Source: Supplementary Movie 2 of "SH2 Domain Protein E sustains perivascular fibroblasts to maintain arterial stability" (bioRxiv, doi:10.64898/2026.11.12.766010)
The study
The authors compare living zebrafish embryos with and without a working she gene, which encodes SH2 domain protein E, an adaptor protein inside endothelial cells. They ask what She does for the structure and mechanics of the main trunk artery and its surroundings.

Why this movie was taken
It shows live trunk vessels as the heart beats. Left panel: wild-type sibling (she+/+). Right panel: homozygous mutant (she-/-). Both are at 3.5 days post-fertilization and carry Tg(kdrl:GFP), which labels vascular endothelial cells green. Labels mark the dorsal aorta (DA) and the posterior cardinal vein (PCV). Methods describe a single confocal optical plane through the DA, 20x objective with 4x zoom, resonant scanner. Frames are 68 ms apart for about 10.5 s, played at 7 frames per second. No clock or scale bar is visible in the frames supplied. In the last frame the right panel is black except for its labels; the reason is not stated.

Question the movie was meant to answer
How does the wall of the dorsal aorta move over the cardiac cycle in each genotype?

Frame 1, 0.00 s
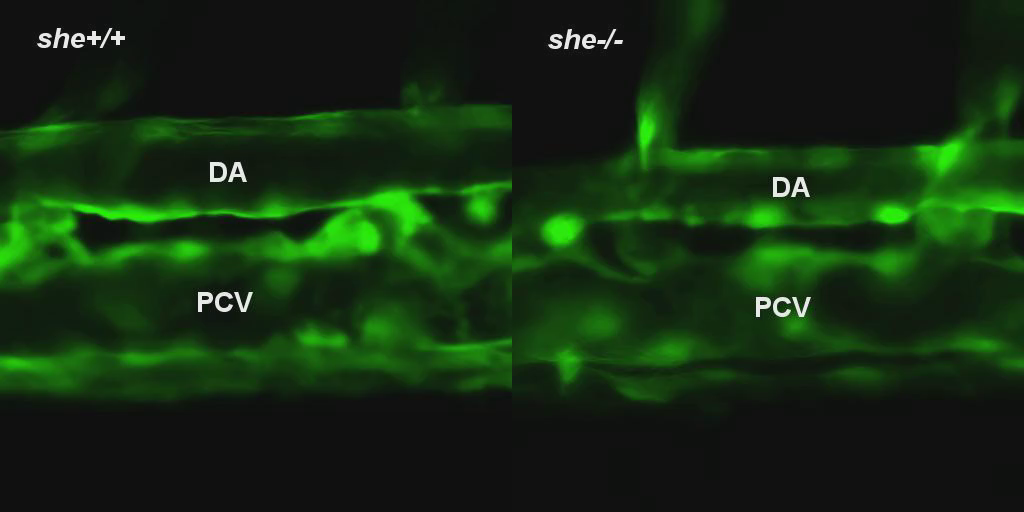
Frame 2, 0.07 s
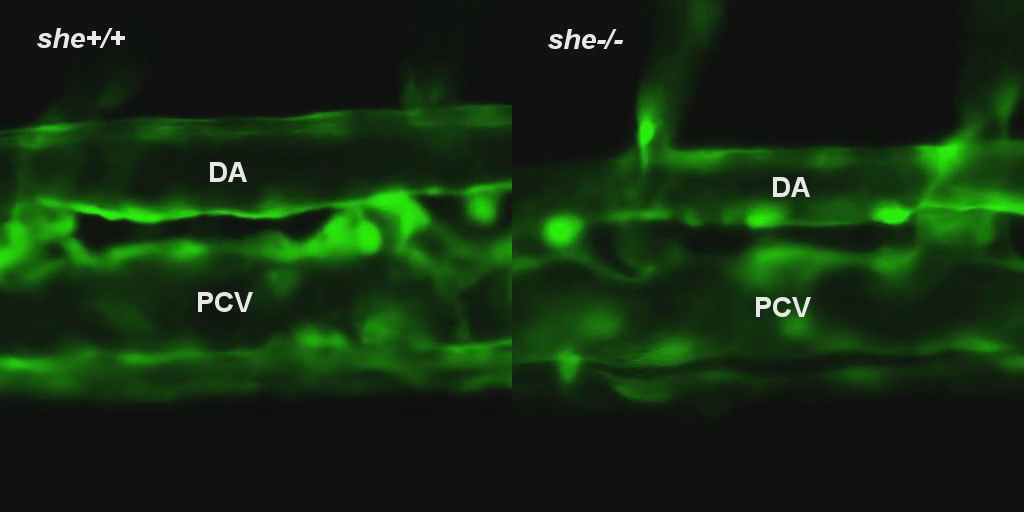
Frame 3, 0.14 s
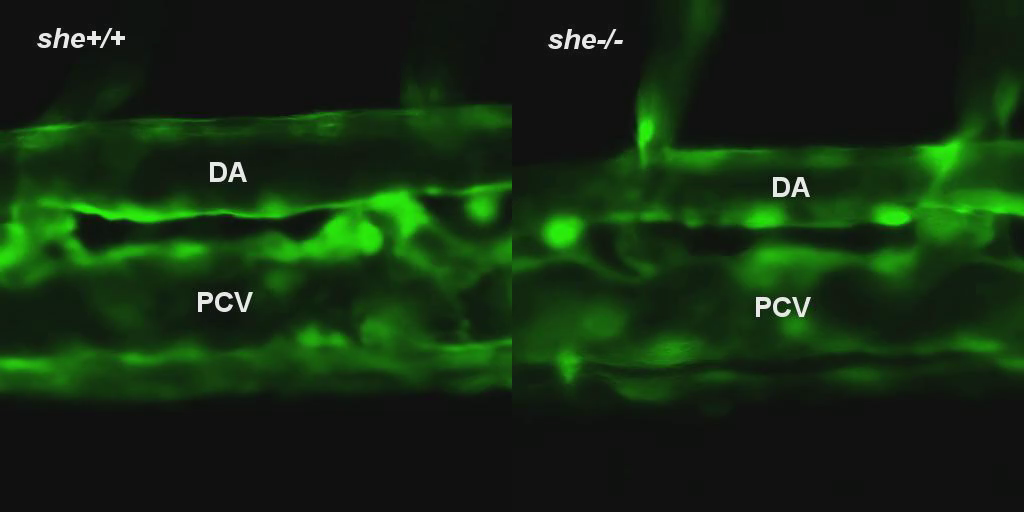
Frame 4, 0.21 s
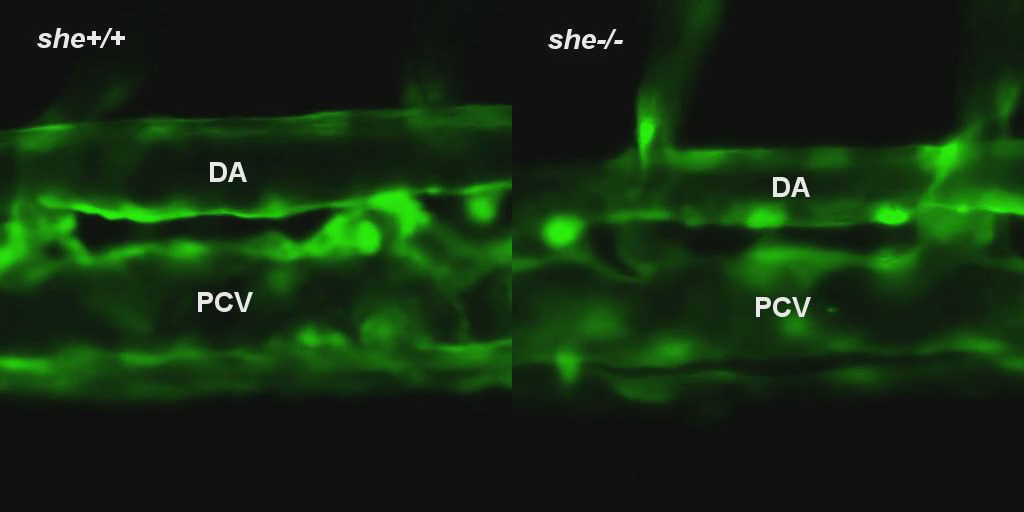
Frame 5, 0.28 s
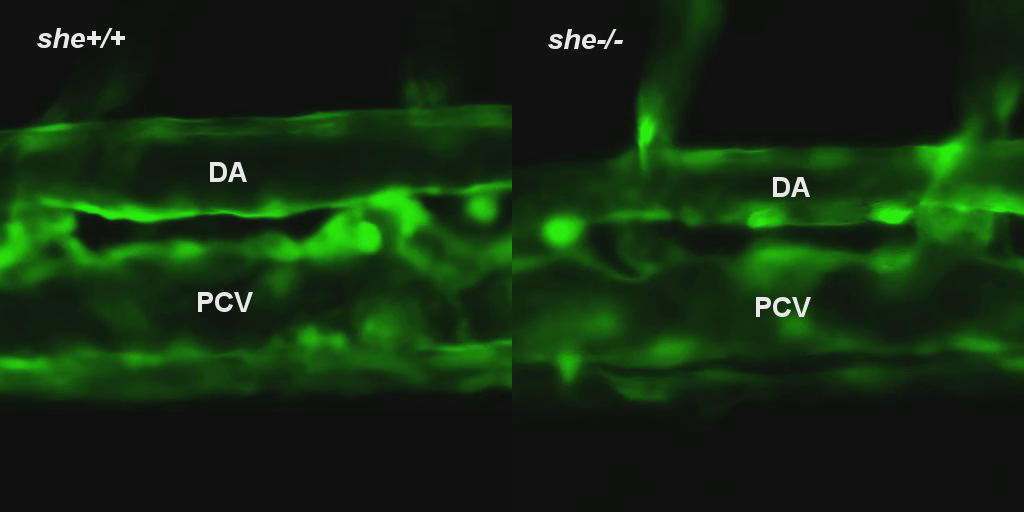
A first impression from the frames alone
One off-centre optical plane could produce both the narrow mutant aorta and its larger relative swing. The movie shows a mutant aorta about three-quarters as wide as the sibling's, with roughly twice the typical floor travel relative to width. The notes treat these as two separate results. The mutant lumen also looks hazier with kdrl:GFP than the sibling's, as if the plane grazes a side wall. By geometry, if a round tube is cut off-centre so that the chord is 0.75 of the diameter, the relative chord change is the relative radius change times (1/0.75) squared, about 1.8-fold. A sibling-sized mutant aorta with ordinary stretch, cut this way, would therefore look both narrower and more pulsatile. This is an inference, and a truly narrow, more distensible artery remains possible. It matters because it bears directly on the movie's question.

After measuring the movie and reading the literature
Slice position may exaggerate the mutant artery's pulse
In this one pair of fish the mutant artery was probably filmed nearer its side than the normal artery, which can make it look narrower and stretchier, but when matching positions are compared the extra movement is larger than the simplest version of that explanation predicts, and one slice cannot settle the cause.

Does the mutant dorsal aorta look narrow and springy because of biology, or because of where the optical slice fell? The deciding test, stepping through depth in these embryos, cannot be run: the movie holds one plane from one embryo per genotype.

The observation largely holds. The mutant aorta is 0.76-0.80 as wide as its sibling's and its lumen is hazier (0.22 vs 0.09 of wall brightness). Unmatched, its diameter swings 1.4 times as much relatively. Matched by position between intersegmental vessels, it swings more in 4 of 4 segments: 1.6-2.65 times relatively and 1.36-1.94 times absolutely. Injected motion was recovered to within about 13%, though the mutant roof is noisy.

Anatomy suggests the slices differ in depth. In 2 of 2 mutant intersegmental vessels the part near the aorta is bright and sharp; in 0 of 2 sibling vessels is it so. These vessels join the aorta dorsolaterally (established knowledge), so the mutant plane is probably more lateral (inference, about 60%).

That does not make geometry the whole answer. For a sibling-sized aorta the chord law predicts at most 1.72-fold relative and 1.31-fold absolute excess. The matched absolute excess is larger in 4 of 4 segments and the relative excess in 2 of 4. Only a wider mutant aorta cut further off-centre would rescue it. Haze dims with expansion in both fish, so it does not single out the mutant, and edges are only slightly blurrier.

Other causes stay open. This pair's hearts beat at 2.08 and 3.52 Hz, although another pair beats at 2.24 and 2.43 Hz. The mutant bulbus arteriosus is also more distensible in brightfield, which favours a real mechanical or loading difference. Real narrowing this early is less clear: mutants are wider at 3 dpf, and Movie 1's mutant matches its rescued control (0.94-1.03) at frames 14-26, reaching 0.76 only at frame 54.

The paper rests on 17 embryos per genotype, imaged before genotyping. One off-centre slice cannot explain that. The authors raise pulse pressure; I found no mention of plane position. Fig. 2's expansion panels appear enlarged 7-8%, which exaggerates motion to the eye only.

Conclusion: a fair caution about one representative pair. A more lateral plane is seen indirectly; that it causes the excess swing is untested, and the simplest version predicts too little. Off-centre geometry alone: about 12%. Fast volumes giving true cross-sectional area would settle it.

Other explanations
1. Real difference in aortic pulsation (distensibility), with or without real narrowing: about 45% as main cause of the excess swing. For: larger in 4 of 4 matched segments, beyond the simple chord prediction; paper's n=17 per genotype, means about 0.038 vs 0.026 (Fig. 2E); the mutant bulbus arteriosus is also more distensible in brightfield (about 0.124 vs 0.08, Fig. 8K). Against real narrowing in particular: mutants are wider at 3 dpf, and in Movie 1 the mutant/rescued width ratio is 0.94-1.03 at frames 14-26, reaching 0.76 only at frame 54 (1 embryo each, even sampling assumed, rescued control). For narrowing: 4 dpf mean about 12.6 vs 14.2.

2. Different pulse load: about 20% as main cause, compatible with 1. For: 2.08 vs 3.52 Hz in this pair, if 68 ms applies to both panels; enlarged chambers and backflow at 4 dpf (Fig. 8); authors concede pulse pressure. Against a general rate difference: 2.24 vs 2.43 Hz in Movie 3 (1 embryo each).

3. Measuring site and tethering: real within each vessel, but matching position did not remove the mutant excess, so not sufficient.

4. Smaller denominator only: weakened; absolute swing is also larger at matched sites in 4 of 4 segments.

5. Haze from a smaller vessel or brighter wall rather than plane position: not excluded.

6. Normal embryo variation: 3 dpf wild-type vertical diameters span about 9-19 um; with 1 embryo each, the width ratio is unremarkable.

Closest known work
NEAREST OPENED: PMC10798624, the group's earlier she paper. Same: mutant aorta wider at 1-2 dpf, narrower at 4 dpf. Left as new: only the caution that plane position could mix apparent width and pulsation in this movie; the passages found do not test pulsation.

PMC11392406 (opened): 3D zebrafish aorta cross-sections with dorsal flattening. Same: one circle or diameter is a poor description. Differs: no she; passages found are static. Flattening would alter the circular chord law (inference).

PMC7644104 (opened): fibroblast ablation narrows the aorta; no beat-to-beat measurement in passages found.

PMC11848543 (opened): angiotensin and zebrafish aortic diameter; no chord discussion in passages found.

PMC10030093 (opened): ultrasound plane and human aneurysm diameter; plane-dependent size error, no pulsatile gain in the passage found.

That an off-axis longitudinal plane shortens a tube's diameter is familiar in vascular ultrasound (memory, a lead only; checks returned no paper testing it).

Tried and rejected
Smaller denominator as the main reason for the excess: held in unmatched windows, rejected after position matching. Haze pulsation as a side-wall signature: beat-locked in both fish, not discriminating. Width-swing slope as a test of the chord law: -4.5 and -3.3 versus -2, confounded by position and a narrow width range. Roof motion as a test of off-centre cutting: mutant roof noise 0.30 px exceeds most roof signals. Absolute microns: Fig. 2's bar implies about 27 and 22 um against 14-17 um in Fig. 1F, so ratios only. First focus values included the genotype label, redone in a check. First Movie 1 tracker mixed in failed columns, redone with failures excluded. Mutant x=760 floor window in a check misplaced the edge; superseded by a check.

